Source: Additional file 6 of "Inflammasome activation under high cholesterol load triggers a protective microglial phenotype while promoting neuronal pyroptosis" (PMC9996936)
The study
The authors raise the cholesterol content of cultured microglia and of human SH-SY5Y neuroblastoma cells, expose them to bacterial products or amyloid-β (Aβ), and study inflammasome signalling and cell death.

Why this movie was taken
It is one of four related live recordings (mock; Aβ; cholesterol plus Aβ; cholesterol plus GSHee plus Aβ). Here SH-SY5Y cells were loaded with cholesterol (cholesterol:methyl-β-cyclodextrin, 1 h), pre-treated with glutathione ethyl ester (GSHee, 4 mM, 30 min), a cell-permeable form of the antioxidant glutathione, then given Aβ (10 µM). Green is mNeoGreen-tagged gasdermin D (GSDMD), a protein that can form membrane pores in pyroptotic death; it is expressed from a transfected plasmid. Single panel, spinning disk confocal, 60x objective. The methods give one frame every 20 min; the file has 13 frames. No clock or scale bar is visible in the two frames seen, and the time after Aβ at which the clip begins is unsure.

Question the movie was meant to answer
How is GSDMD distributed in these cells over time, and does cell shape or survival change under this treatment?

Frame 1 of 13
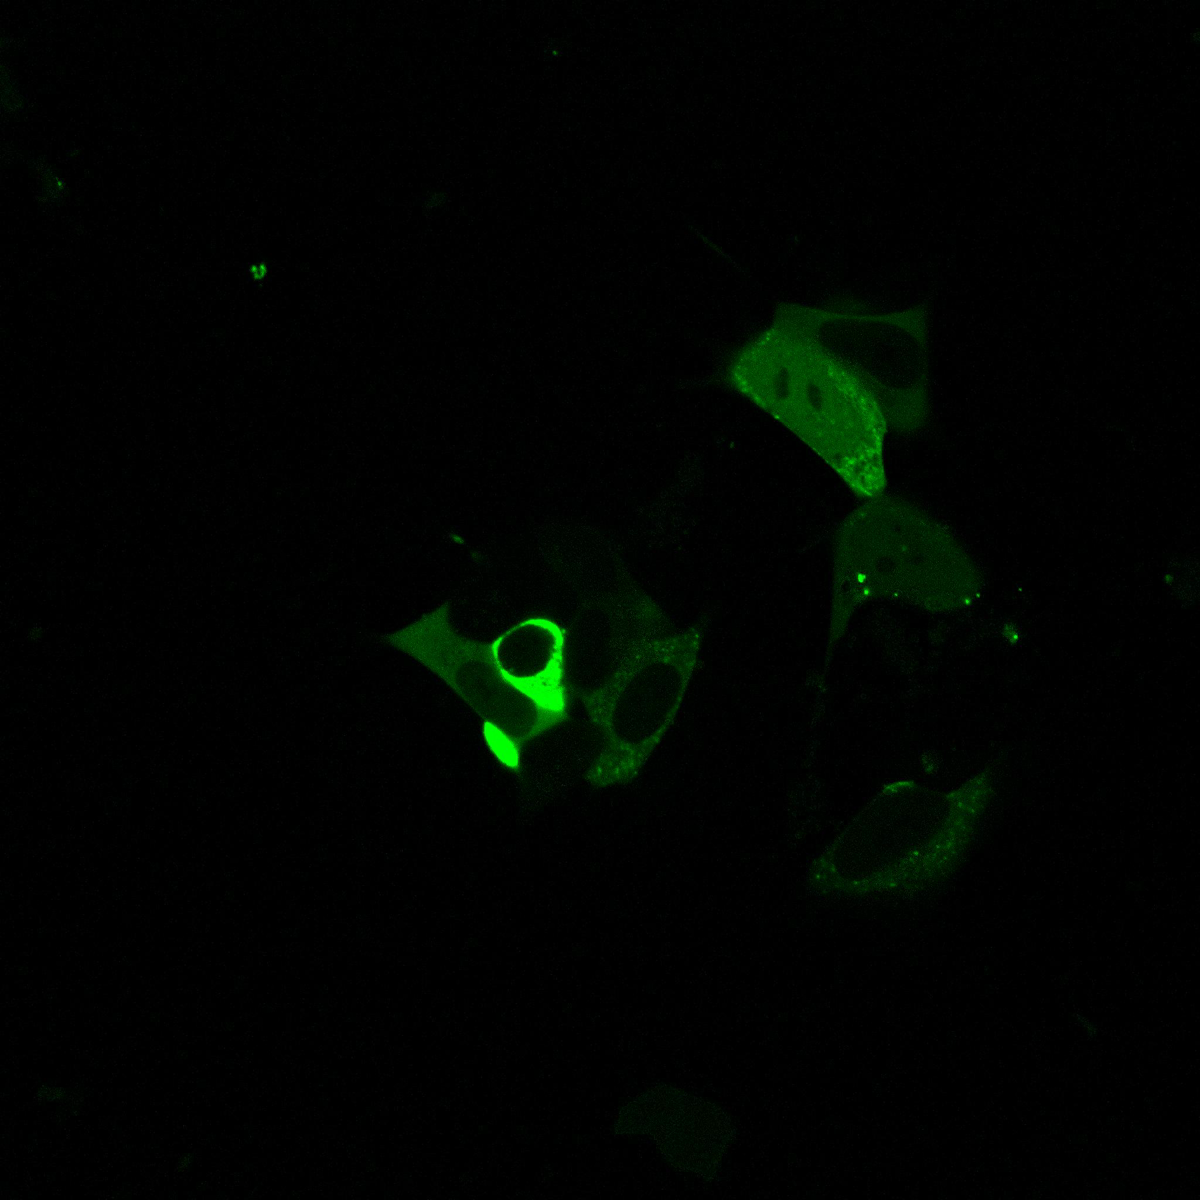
These SH-SY5Y neuroblastoma cells carry gasdermin D (GSDMD) in its resting setting or close to it: most of the tagged protein lies diffusely inside flat, angular, attached cells, without a continuous plasma-membrane rim. From other work, full-length GSDMD is autoinhibited until inflammatory caspases cut it; the freed N-terminal half then inserts into membranes and assembles pores, causing ion flux, swelling and lysis. Elsewhere, cholesterol loading of mitochondria impairs glutathione import and sensitises cells to Aβ. GSHee supplies glutathione directly, so the test is whether antioxidant rescue changes GSDMD's distribution or the cells' fate.

Transfected cells differ widely in expression, and untransfected neighbours go unseen. In several cells GSDMD stays out of a dark oval nucleus, whereas in two of the right-hand group it also fills what appears to be the nucleus, sparing probable nucleoli. Fine puncta dot the cytoplasm and edges of some cells; these could be GSDMD on vesicles or organelles, or overexpression aggregates, and the tag cannot tell cleaved from intact protein. One small, very bright cell in the central cluster has its cytoplasm squeezed around a round nucleus, beside a compact bright body. That cell may be rounding or stressed, or simply a heavy expresser. No ballooning is evident.

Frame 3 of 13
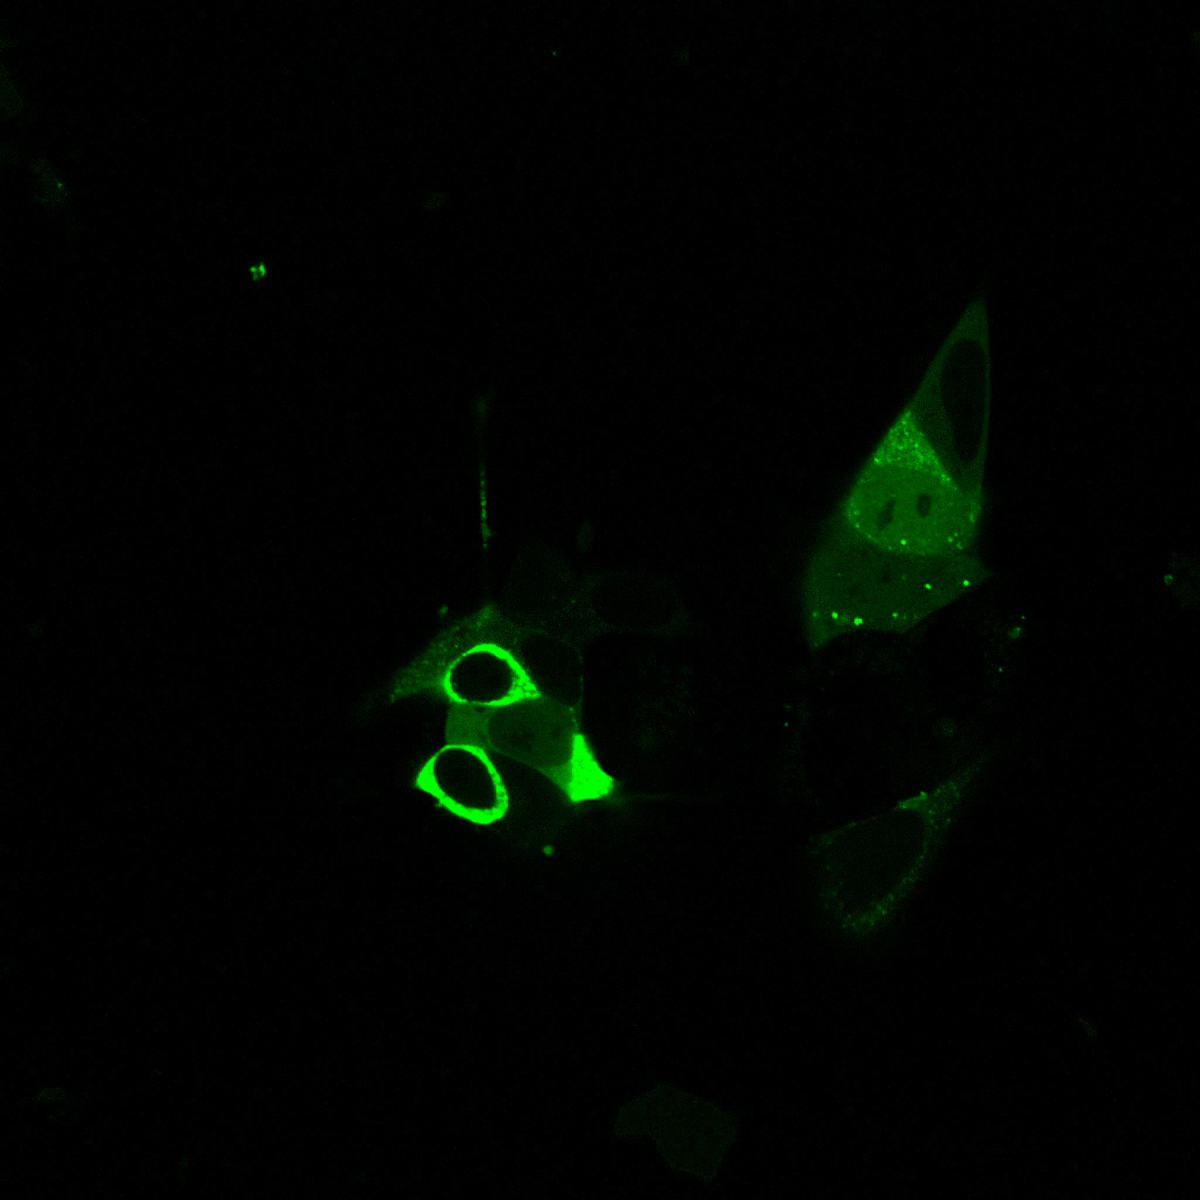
The neuroblastoma cells are crawling and reshaping rather than lysing: over about 40 minutes, the right-hand group moves together and lengthens into a tapered stack, with each cell still holding its diffuse GSDMD. Such coordinated movement needs working actin, adhesions and an energy supply, which argues against pore-driven collapse so far, though it does not prove that GSHee is the cause.

The central cells change places so much between frames that identities are uncertain. Two strong expressers now surround dark ovals. These thick bands are most likely cytoplasm around a GSDMD-free nucleus, not pores lining the plasma membrane, although a large vacuole is possible. The earlier compact bright body may have been part of another strong expresser, so my stress reading weakens. A thin, beaded process remains above the cluster, probably a neurite or retraction fibre.

In the right-hand group, puncta now lie along the lowest cell's free edge, consistent with moving vesicles or aggregates. The separate cell below looks dimmer and narrower, perhaps through reshaping or a focus shift.

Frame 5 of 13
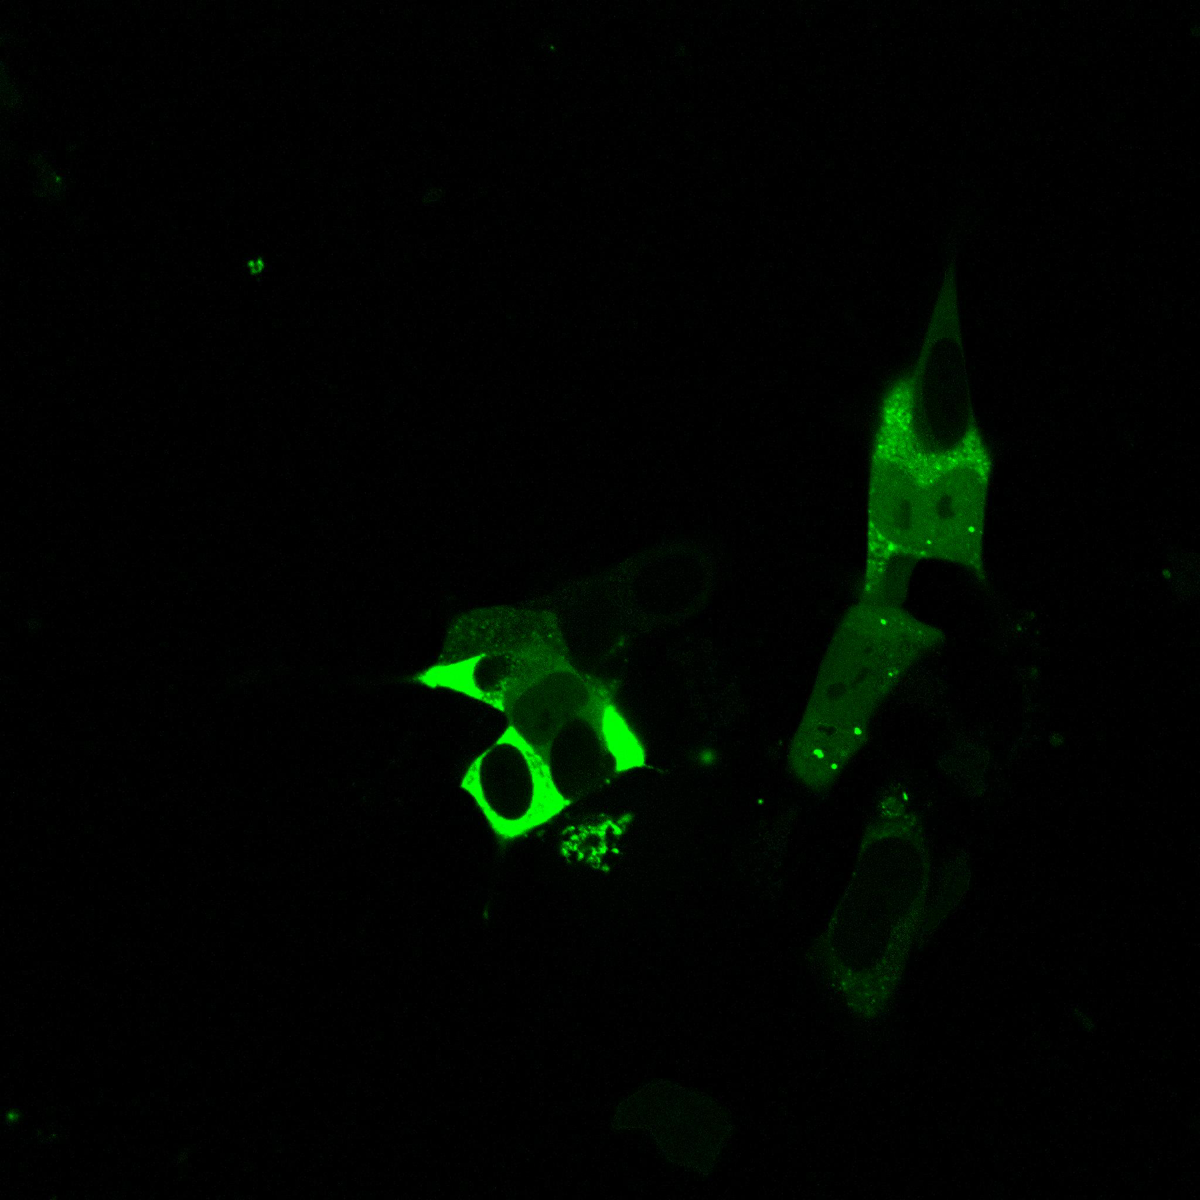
The neuroblastoma cells are still remodelling without a visible lysis event. In the right-hand group, a gap opened between the middle and lowest cells; the lowest then stretched away, leaving only a narrow link on one side, made of a leg of the middle cell and a dimmer strip that could belong to the lowest or the top cell. This is expected from traction and partial junction loss. The lowest cell's GSDMD stays diffuse, with a few large puncta near its far end. The middle cell's GSDMD-filled nucleus now looks indented where the top cell's blunt end presses toward it; nothing shows division.

In the cluster, the strong expressers changed from smooth rings to angular, spread shapes around dark ovals, which strengthens the cytoplasm-around-nucleus reading and argues against swelling. The beaded process above is gone, through retraction or loss of focus.

A patch of dense, bright granules appeared beside the cluster within 20 minutes. All three strongly expressing bodies persist, though only two show a nucleus and the third may be part of one of them, so none of these has visibly burst; engulfed GSDMD-containing debris, an arriving fragment or vesicles in a dim cell are possible. The separate lower cell looks fuller again, so its earlier dimming was not progressive loss.

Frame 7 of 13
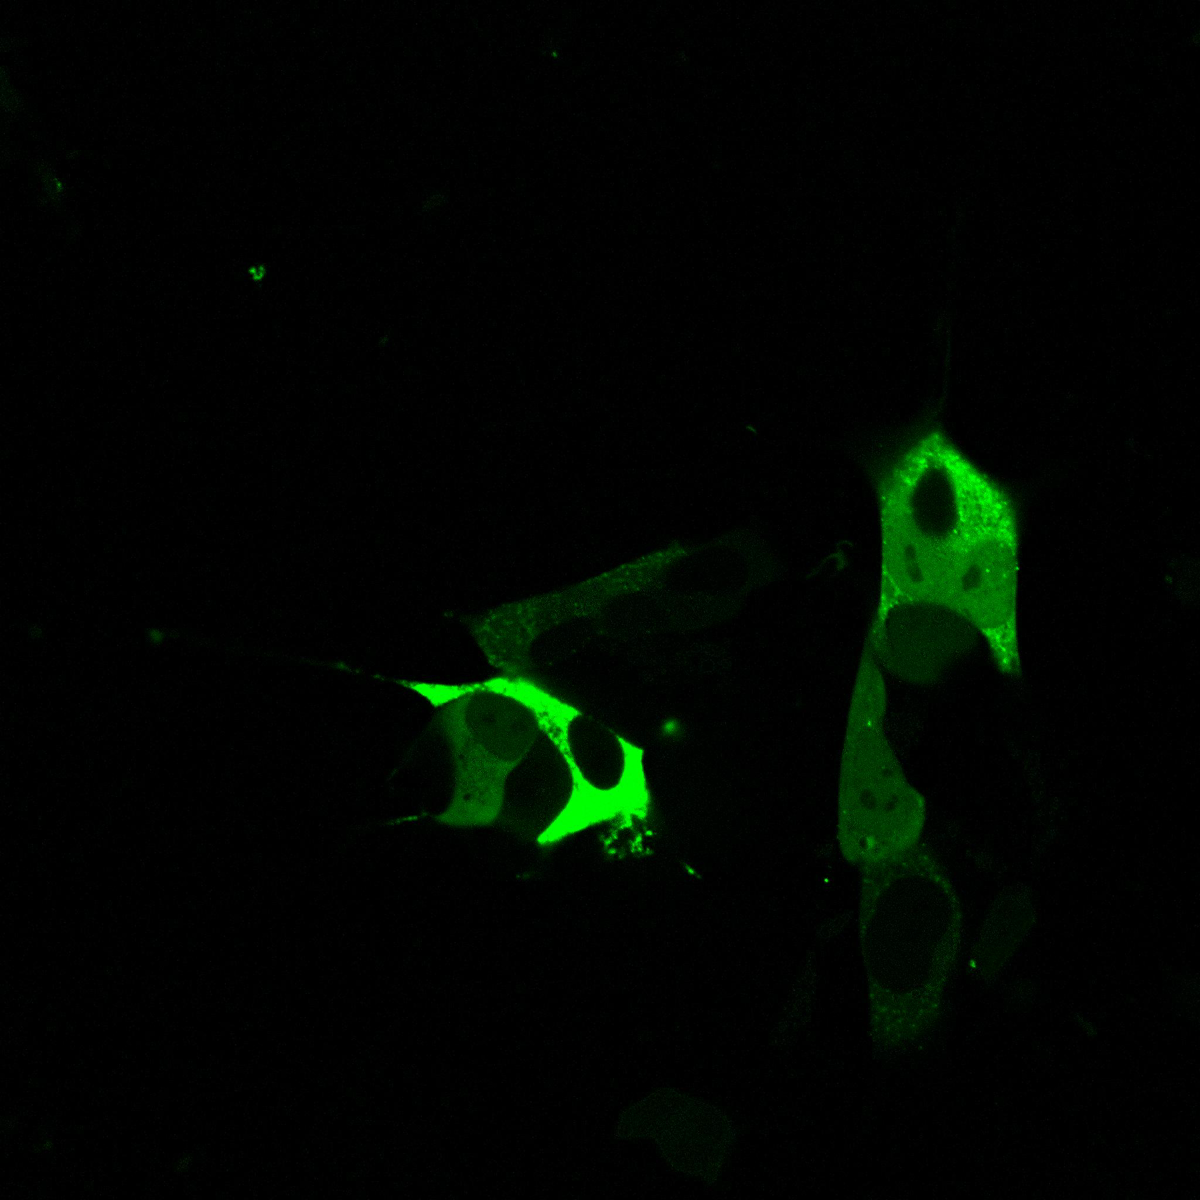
The neuroblastoma cells keep pulling and re-contacting one another, and the top cell of the right-hand group is sliding across its brighter middle neighbour. At frame 6 a dim strip of the top cell already crossed the middle cell toward the lower gap, hiding part of its nucleus; now the dim dome beneath the middle cell has the same GSDMD level as the top cell's cytoplasm, while a dark oval remains above. The dome is thus probably the top cell's advancing body, not swelling, and the thin strands above are its trailing process. This can also explain the middle nucleus: a smooth single outline with two nucleoli at frame 3, pressed and partly covered since.

The lowest cell was first held only by a thin tether, then stretched into a narrow body touching both the group above and the separate cell below.

In the cluster, the strongly expressing cytoplasm stays bright but shows one nucleus, where two showed at frame 6; overlap, focus or loss of one cell could explain this. A beaded process lengthened from it while its base stayed put, which favours neurite extension over trailing retraction. The granular patch touches a strong expresser, perhaps through uptake or simple contact.

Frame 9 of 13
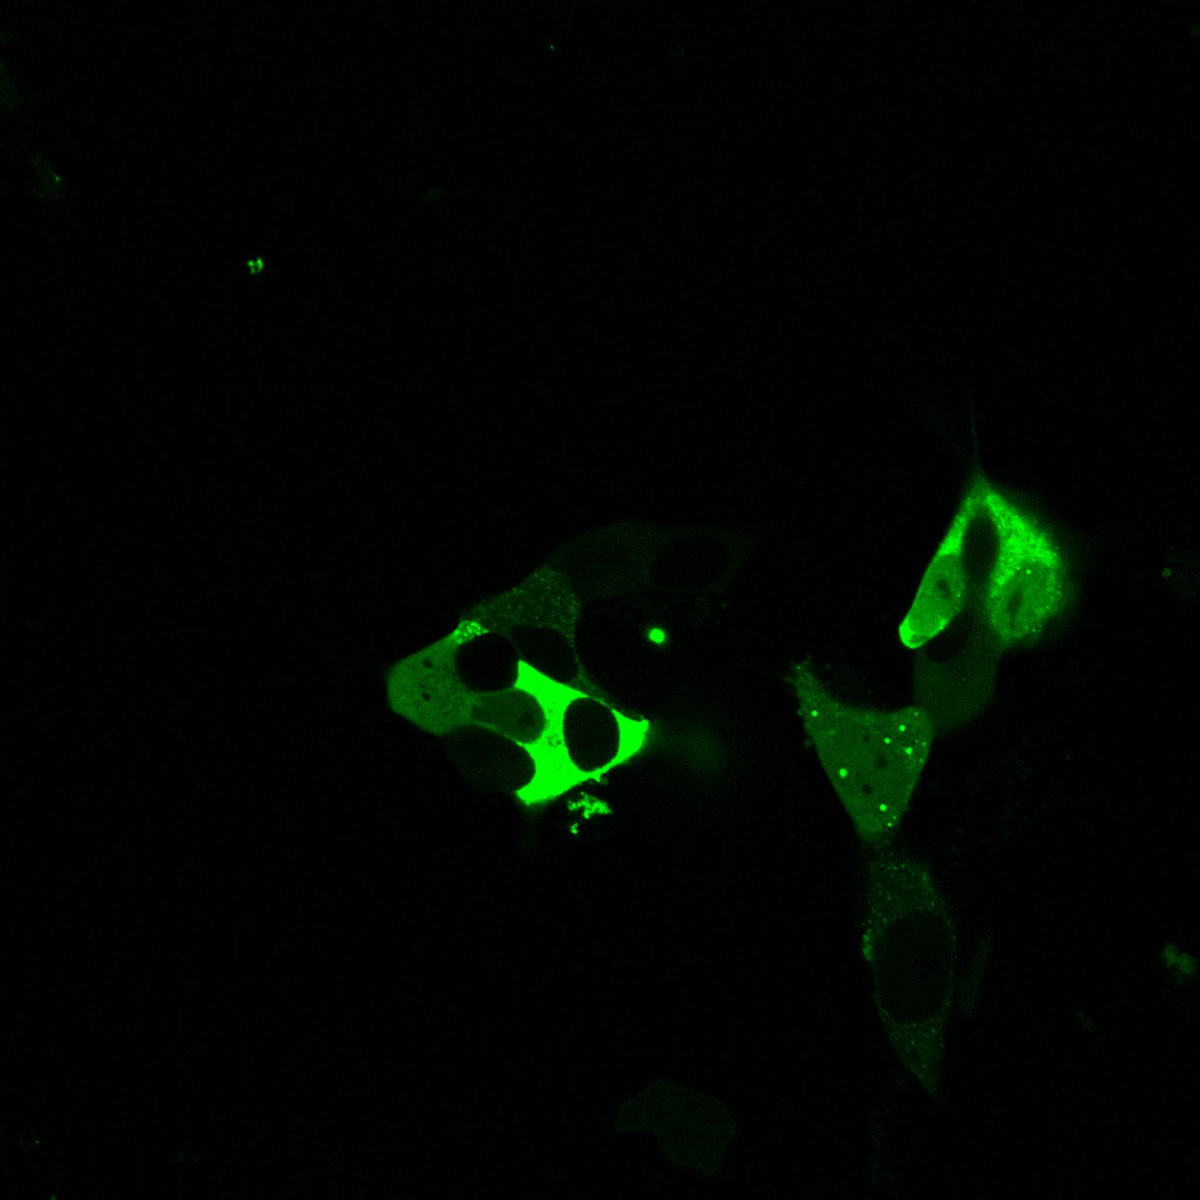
The top cell of the right-hand group is squeezing past the middle one, carrying its nucleus through a narrow passage. At 20 minutes it ran from a thin tip above, between two separated parts of the middle cell's nucleus, to a dim tail below; now its GSDMD-free nucleus shows as a slim oval in the cleft and a second dark area beyond it. In migrating neurons elsewhere, nuclei deform in this way through tight gaps (PMC7080992). The middle cell's two nucleolus-bearing lobes are therefore being pushed apart by its neighbour; one deformed nucleus or two nuclei both remain possible.

The lowest cell stayed narrow for the first 20 minutes, then spread into a broad triangle. About nine bright foci show in this plane, against two or three just before, but puncta of similar size have been in this cell since frame 1, so spreading may have brought them into view. They suggest vesicles, organelles or aggregates rather than a pore rim; the tag cannot show cleavage.

In the cluster, the long beaded process vanished within 20 minutes, leaving bright, later granular material near its base: retraction or fragmentation, not stable neurite growth as I suggested. One strong nucleated expresser remains. A detached round GSDMD-rich body and out-of-focus haze nearby could be shed fragments or a dying cell's remains, but no burst was seen.

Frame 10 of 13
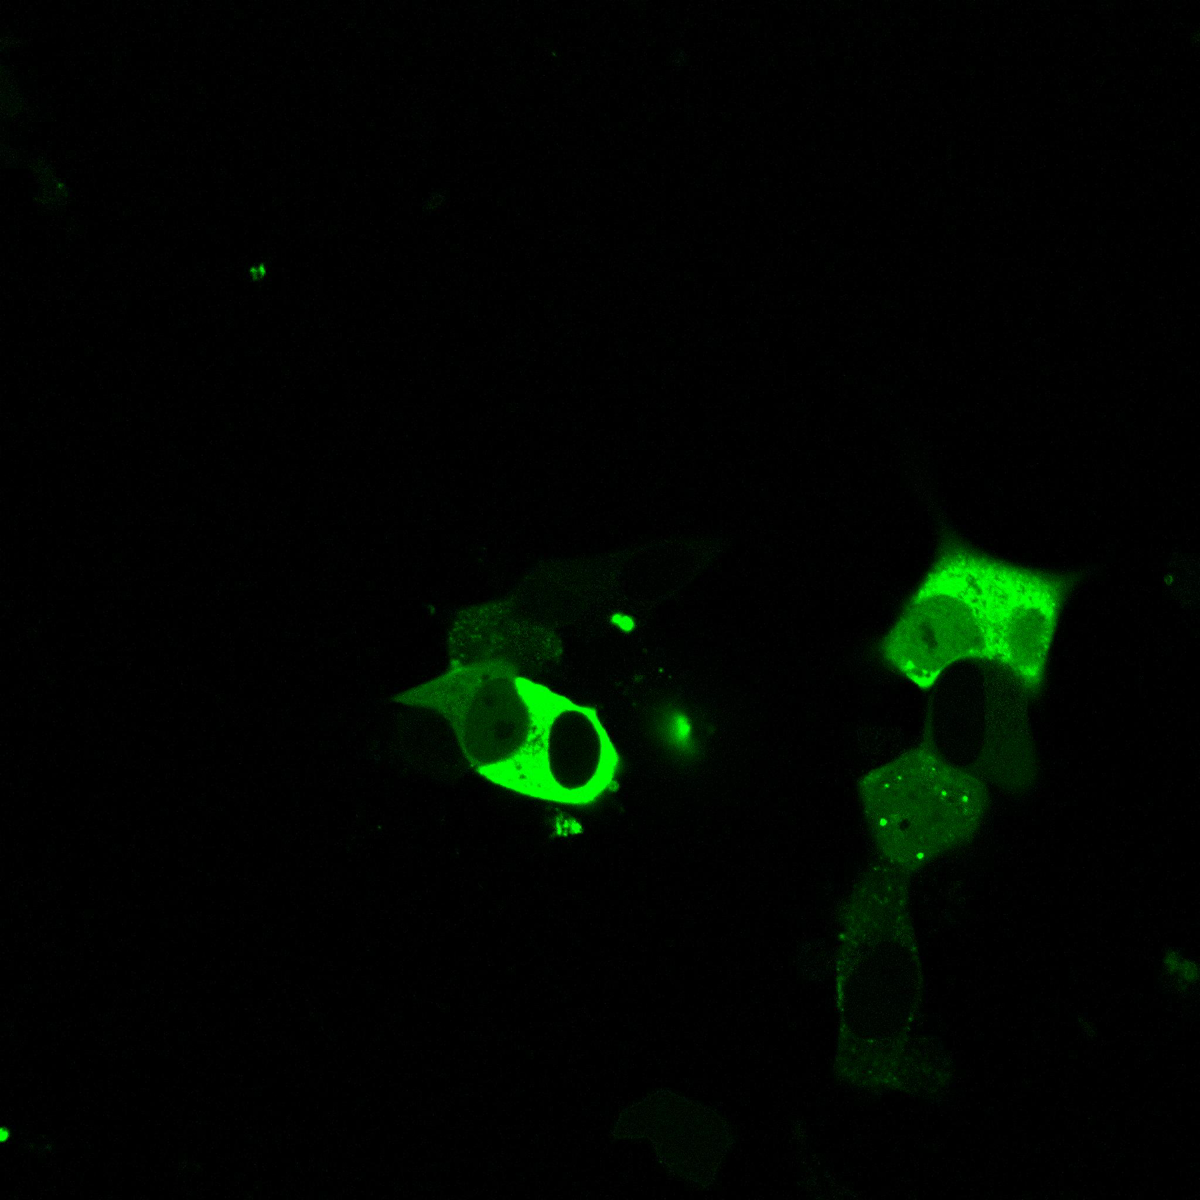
The neuroblastoma cells keep exerting traction and sliding past one another, and the GSDMD foci persist without lysis. The focus-bearing cell drew in its corners to become a compact polygon within 20 minutes, yet it keeps several round foci, diffuse GSDMD and no rim, so this looks like contractile reshaping. The foci have not obviously grown or moved to the membrane, which fits stable vesicles or aggregates.

Above it, the former top cell has completed its passage: its GSDMD-free nucleus, squeezed out of shape 20 minutes earlier, is again a full oval and lies below the middle cell with the rest of its body. The middle cell's lobes have closed behind it into one continuous cytoplasm, with a larger and a smaller nuclear profile. That favours one cell whose nucleus was pushed apart or folded, or a binucleate cell, over two separate cells.

In the cluster, the strong expresser pulled in its pointed end and became smoother, with a small knob at its edge. A blurred GSDMD-rich body now lies beyond that end, where only haze was visible: a shed tip, debris or a rounded cell entering focus. The strong expresser still retains its GSDMD, so it has not lysed.

